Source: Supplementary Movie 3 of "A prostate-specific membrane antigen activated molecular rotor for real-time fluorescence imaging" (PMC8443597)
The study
The authors make small fluorescent probes that bind prostate-specific membrane antigen (PSMA), a membrane protein of prostate cancer cells, and are designed to light up on binding. They test them on protein, living cells, patient tissue and mice.

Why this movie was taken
It is one of the inhibitor experiments accompanying the filming of probe alone. Living LNCaP human prostate cancer cells, which express high PSMA, were pretreated for 30 min with an inhibitor, then given 10 µM ODAP-490 without washing. Which inhibitor is unsure: the main text cites this movie for chlorpromazine (10 µM, targets clathrin-dependent endocytosis), but the supplementary file list says ZJ-43 (100 µM, a PSMA inhibitor that competes with the probe). Red, ODAP-490; blue, nuclei (Hoechst 33342). Single confocal view, 37 °C, one frame every 3 min for 2 h; printed clock (h:min:s) runs from 00:03:00 to 02:00:00. No scale bar in the frames.

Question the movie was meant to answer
With the inhibitor present, does red probe signal change over 2 h, and if so where in the cells, when and how much?

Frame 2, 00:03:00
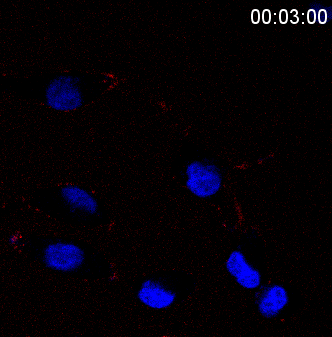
These LNCaP cells carry PSMA, a zinc peptidase anchored in the plasma membrane with its catalytic site facing the medium. From other work, PSMA in LNCaP cells is taken up through clathrin-coated pits into endosomes, and antibody cross-linking can induce this (PMC3686812). ODAP-490 is a rotor: free in water it loses its excitation energy by internal twisting, and it should brighten when binding restrains that motion. The two candidate inhibitors act at different steps. ZJ-43 would occupy the binding site and keep both surface and interior dim, whereas chlorpromazine should leave surface binding intact and hinder delivery inside.

The probe is only now reaching the cells: the medium was almost dark at 0 min and is faintly speckled at 3 min. Little is bound. ODAP-490 signal is weak and patchy, confined to cell margins and the tips of tapering processes, with a faint streak between two neighbouring cells, already lit at 0 min, that is probably membrane of a process or contact. The cell bodies stand out as silhouettes darker than the medium, so the unwashed probe is still largely outside and has not leaked freely across the membrane. In the paper's probe-alone movie, margins at 3 min already carry about five times more signal, so binding looks low here from the start. The intact, smooth interphase-like nuclei give no sign of dying cells. Sparse edge signal fits early binding to PSMA, but could also be residual binding under competition or nonspecific sticking; one frame cannot identify the inhibitor.

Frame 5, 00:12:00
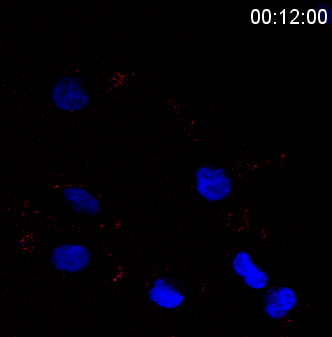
Over these nine minutes the cells hold ODAP-490 at their edges and take almost none inside. The same margins and process tips stay lit, now as somewhat more discrete dots, while the perinuclear cytoplasm, where endosomes would be expected to gather, remains dark. The streak between two neighbours has become a dotted, U-shaped outline, which supports reading it as membrane around the end of a process. The dots could be probe-bound PSMA clustered in the membrane or at its folds, but vesicles just beneath it would look the same here.

Edge signal has not clearly grown, so binding has either levelled off low or is being held back. Speckle in the medium has faded, probably from probe mixing, adsorption or bleaching, or a focus shift; this weakens the dark-cytoplasm contrast as evidence for exclusion. Blocked uptake and competed binding both remain possible, and twelve minutes may simply be too early for visible internalisation. The nuclei remain intact, and their common shift is field drift, not migration.

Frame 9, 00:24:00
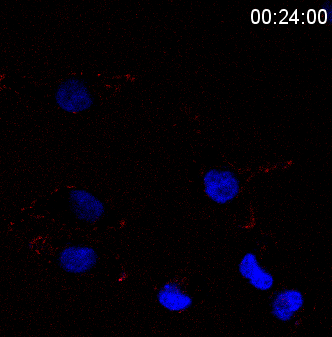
The cells still keep most of their ODAP-490 at the surface, but more of the outline is now marked. The dotted margin of the process beside the central cell has filled into a nearly continuous line, and the two left-hand cells show longer stretches of beaded edge. This fits slow, incomplete labelling of membrane PSMA, although a small focus shift could also bring more membrane into view. Other edges dimmed: the U-shaped process end lost one arm and kept the other, through reshaping, tilt or focus. Cell-associated signal has risen by roughly half since 12 min, but from so low a level that it is little above where it stood at 3 min.

The first hint of signal away from the margins is a faint cluster of specks beside one lower nucleus, present from about 18 min, with a few specks over its bottom right-hand neighbour by 21 min and a few near the end of the bent nucleus by 24 min. These could be early endosomes, or membrane lying above or below the nucleus. Elsewhere the cytoplasm remains dark, so uptake is minimal at 24 min. Edge signal with little inside does not by itself point to blocked endocytosis: in the probe-alone movie most signal is also still at the margins at 24 min, but there it is five to six times stronger. What is low here is the amount bound.

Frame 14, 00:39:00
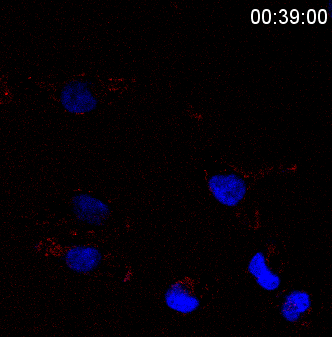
The cells are now gathering some ODAP-490 inside, slowly and unequally. The doubtful specks beside one lower nucleus have built up over successive frames into a compact cap of dots, a smaller cluster has grown at the end of the bent nucleus, and more specks lie over the bottom right-hand nucleus. In the lower left-hand cell, the outlined process has filled with dots reaching back to the nucleus. Gradual, one-sided, punctate accumulation fits bound PSMA entering endosomes that collect near the nucleus, although without a membrane or endosome marker, folded surface membrane above or below remains possible.

The upper left-hand cell's beaded margin has broken up, but the cell has not lost probe: dots now lie between the margin and the nucleus and its total has risen, as expected if labelled membrane is moving inward. The outer part of the central cell's long process has become fainter and more broken; internalisation could contribute, but so could focus drift or bleaching. The U-shaped end regained its second arm before fading again, so its earlier loss was probably a focus effect rather than reshaping.

Nearly half of the cell-associated signal now lies close to nuclei, against about a quarter at 24 min. The probe-alone cells reach a similar share at this time with about five times the signal, so what looks reduced here is the amount bound more than the step that carries it inside.

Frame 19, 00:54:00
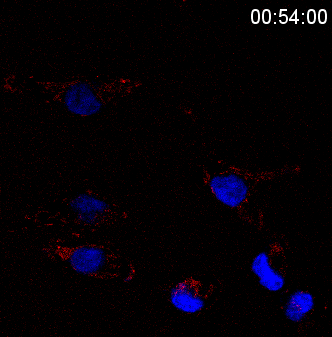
The cells are gaining bound ODAP-490 steadily, by more than half in these 15 minutes, with the strongest build-up beside nuclei. The lower cell's one-sided cap has grown denser and now overlaps the dimmer end of its nucleus, probably vesicles or membrane above or below it rather than entry into it. The cell with the bent nucleus has a brighter cluster and a faint dotted arc enclosing dark cytoplasm. In the lower left-hand cell, dots have concentrated where the process meets the nucleus, as expected if endosomes move inward, though no single dot can be followed.

The central cell's gain is also close to the nucleus: dots now line its upper edge and the base of the long process, while the outer part of that process is no brighter than at 39 min. The upper left-hand cell gains on both sides of its nucleus and toward its tip. Surface and interior labelling thus cannot be separated everywhere, but the new signal lies mostly inward of the margins marked earlier. The medium has not brightened, so the gain is cell-associated.

Binding and probable uptake thus continue together under the inhibitor. Leaky clathrin block, another entry route or incomplete competition could each explain this; the bottom right-hand cell shows no net gain.

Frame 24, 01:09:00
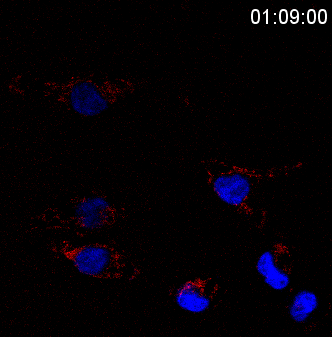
The cells now hold a larger share of their ODAP-490 close to the nucleus, about 70% against 58% at 54 min, while total signal rises only modestly. In the upper left-hand cell, the bright distal tip has faded as dots thickened against the nucleus. Below the central nucleus, scattered specks have gathered stepwise into a compact cluster, while its long process stays beaded and thin. This fits endosomes carrying bound PSMA inward, in other cells usually by dynein along microtubules, though fresh uptake near the nucleus would look similar.

The lower cell's cap gains slightly and the bent-nucleus cell's cluster brightens by nearly half; the cytoplasm they partly enclose stays dark, so the probe is held on membranes or in vesicles rather than spreading through the cytosol. Focus contributes in places: the middle left-hand nucleus shows a fuller outline as dots appear around it. The bottom right-hand cell has lost most of its specks since about 57 min, while the blurred flank of its nucleus has sharpened, so a shift in its focal height is a likely cause.

Slow, partial uptake under the inhibitor continues, and its pattern alone does not identify the inhibitor.

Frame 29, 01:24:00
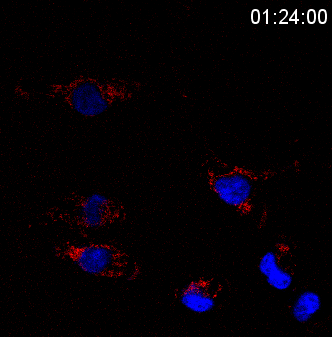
The cells concentrate ODAP-490 beside their nuclei faster than in the previous interval, but the gain is confined to some of them: total cell signal rises by about a third, nearly all in the three left-hand cells and the central one. In the lower left-hand cell, dots pack more densely where the process meets the nucleus. The central cell's lower cluster becomes compact by about 01:15 and then brightens slightly, while signal along its upper nuclear edge forms a more continuous rim. Continued endosomal delivery would explain these gains, with recycling or breakdown not keeping pace.

By contrast, the lower cell's cap has levelled off, the bent-nucleus cell's cluster peaked at about 01:18 and has begun to dim, and the bottom right-hand cell is now almost unlabelled. Different PSMA levels, uptake rates or heights in the focal plane could explain this spread.

The upper left-hand cell's distal tip brightened again around 01:12–01:15, so its earlier fading is poor evidence for inward transport. The middle left-hand nucleus narrows as dots flank it, probably through tilt or focus. Slow accumulation still fits partial inhibition of either kind.

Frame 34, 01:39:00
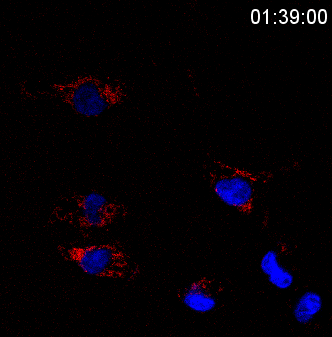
The cells diverge, so the flat total hides opposite changes. The three left-hand cells keep gaining ODAP-490, each by about a sixth, and draw it closer to the nucleus: the upper left-hand cell's dots form a tighter patch and the lower left-hand cell's cluster grows denser, as expected if endosomes retain bound probe while uptake continues. The central cell slips slightly but keeps its compact lower cluster.

The two lower right-hand cells lose probe. The bent-nucleus cell's cluster thins from its 01:18 peak to a few specks, and the lower cell's cap drops by nearly half. Bleaching alone would not spare neighbours. Recycling, probe release or breakdown could explain the loss, as could a small focus shift away from a flat cluster. However, both nuclei keep nearly the same outline and the dim end of the lower nucleus persists, so no large shift is evident.

The rim I placed along the central cell's upper nuclear edge now runs as a straighter line across a dark gap from the nucleus, so it is probably partly cell margin rather than endosomes. The middle left-hand nucleus stays narrow and is now notched on the side facing its densest dots.

Uptake has therefore not reached a common plateau, which does not identify the inhibitor.

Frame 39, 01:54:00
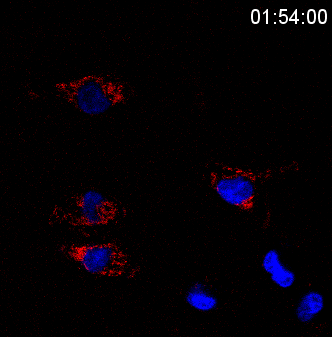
The cells diverge further: the three left-hand cells and the central one gain more ODAP-490, by roughly 10 to 25% each, while two lower right-hand cells lose nearly all of theirs. The bent-nucleus cell's last specks are gone by about 01:48, and the lower cell's cap thins steadily to a few dots by 01:54. Neither cell has simply dropped out of view: the dim end of the lower cell's nucleus stays as bright as at 01:39, and both cell bodies still stand out as silhouettes darker than the speckled medium, so their cytoplasm remains in the plane but without dots. That makes a real loss by recycling with probe release, or by breakdown in lysosomes, more plausible. A small focus shift, or movement of the vesicles above or below the plane, would look the same and cannot be excluded in one optical section.

The central cell's lower cluster is denser and presses against the nucleus, and dots brighten along one flank. That fits continued delivery to, or packing of, perinuclear endosomes. The nuclei stay intact, so there is no sign that cell death explains the loss.

Continued gain in four cells under the inhibitor argues for incomplete inhibition, not which inhibitor was used.

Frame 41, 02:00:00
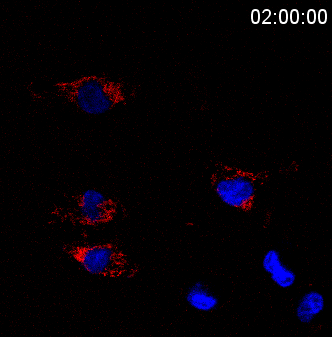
The cells change little in these last six minutes: the three left-hand cells and the central one hold their ODAP-490 in the same perinuclear patches, with changes no larger than flicker between frames. The lower left-hand cell's cluster and the central cell's lower cluster keep their place and density. Six minutes is too short to call this a plateau, since these four cells were still gaining up to 01:54; retained endosomes with slow recycling and continued uptake would fit.

The lower cell has lost its last few specks while the dim end of its nucleus stays visible, which keeps probe release or breakdown open, though neither is shown.

Over two hours, sparse edge binding became patchy juxtanuclear signal, kept by only four of seven cells; those four made about a quarter of their gain after 84 min. The inhibitor therefore did not abolish labelling or apparent uptake. Compared with the probe-alone movie, the signal per cell area is about a fifth at 3 min and a third at 120 min, while a similar share of it ends near nuclei. Less probe bound but normal relative uptake fits incomplete competition by ZJ-43 better than a clathrin block by chlorpromazine, though display settings are not stated and the fields differ, so this is a lean and not an identification.

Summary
LNCaP cells display PSMA on their surface. From other work, PSMA enters through clathrin-coated pits and passes to endosomes (PMC3686812). ODAP-490, a rotor, should brighten when binding restrains its twisting.

The probe reached the field between 0 and 3 min. At 3 min under the inhibitor, the cells carried only sparse signal at margins and process tips. By 24 min more of the outline was marked, with the first specks beside the lower nuclei. From about 39 to 84 min, dots built up beside most nuclei while parts of the nearby cytoplasm stayed dark, so the probe is probably held on membranes or in vesicles. The cells then diverged. The bottom right-hand cell, which had gained specks by 42 min, lost them between about 57 and 75 min, and its two neighbours lost their clusters between about 80 and 115 min. The three left-hand cells and the central one kept gaining, more slowly, to nearly the end. Nuclei stayed intact. Uptake into endosomes is the likeliest reading, but no endosome marker confirms it.

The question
The signal does change with the inhibitor present. It goes from faint edges (00:03, 00:24) to dense juxtanuclear patches (01:09, 01:39, 02:00). Cell-associated signal rises about fourfold from 24 to 120 min, nearly all of it by 84 min; after that the total is flat because gains of about a third in four cells are offset by losses in two. The share of signal close to nuclei rises from about a quarter at 24 min to over three quarters. Four of seven cells end clearly brighter, and three gain and then lose signal.

Compared with the paper's probe-alone movie, the cells carry about a fifth of the signal at 3 min, a ninth at 12 min and a third at 120 min, yet signal reaches the nuclear region in similar proportion and on a similar schedule. Speckle in the medium is similar in the two movies, so the difference is probably not display alone, but settings are not stated, the fields differ and the brightest probe-alone patches are saturated. Reduced binding with normal relative uptake fits incomplete competition by ZJ-43, as the supplementary file list says, better than a clathrin block. It does not settle the identity: the other inhibitor movie, listed as chlorpromazine, is dimmer still at edges and inside, has an almost black medium and so probably different settings.

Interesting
1. The cells with the dimmest Hoechst (the left-hand three) retain most ODAP-490, while the three brightest lower nuclei end almost unlabelled; the central cell, bright in both, breaks the pattern. Focal height, cell state or differing dye efflux could explain this. Confidence is low with seven cells; z-stacks with PSMA and DNA-content staining would test it.

2. The upper left-hand nucleus is flattened and the middle one notched on the side facing the densest probe patch. In the upper cell the flat face is present by about 54 min, before the patch is compact, so the patch need not have made it; probe may be filling a recycling compartment around the centrosome that already sits in a nuclear recess. The cause is uncertain because tilt also changes nuclear outlines. Rab11, Golgi and centrosome markers, with nocodazole, would test it.

3. Three neighbouring cells lose their dots while others hold theirs. In the bottom right-hand cell a focal shift is likely, since the blurred flank of its nucleus sharpens at the same time. In the other two, the cell bodies still exclude the medium and the dim end of the lower nucleus persists, so their cytoplasm is still in the plane; probe release, recycling or breakdown becomes more plausible, though a small focus change remains possible. Confidence in a biological loss is moderate to low. Z-stacks with a membrane marker, lysosome inhibition, and fluorescence-lifetime imaging to separate probe amount from rotor brightness would distinguish these.

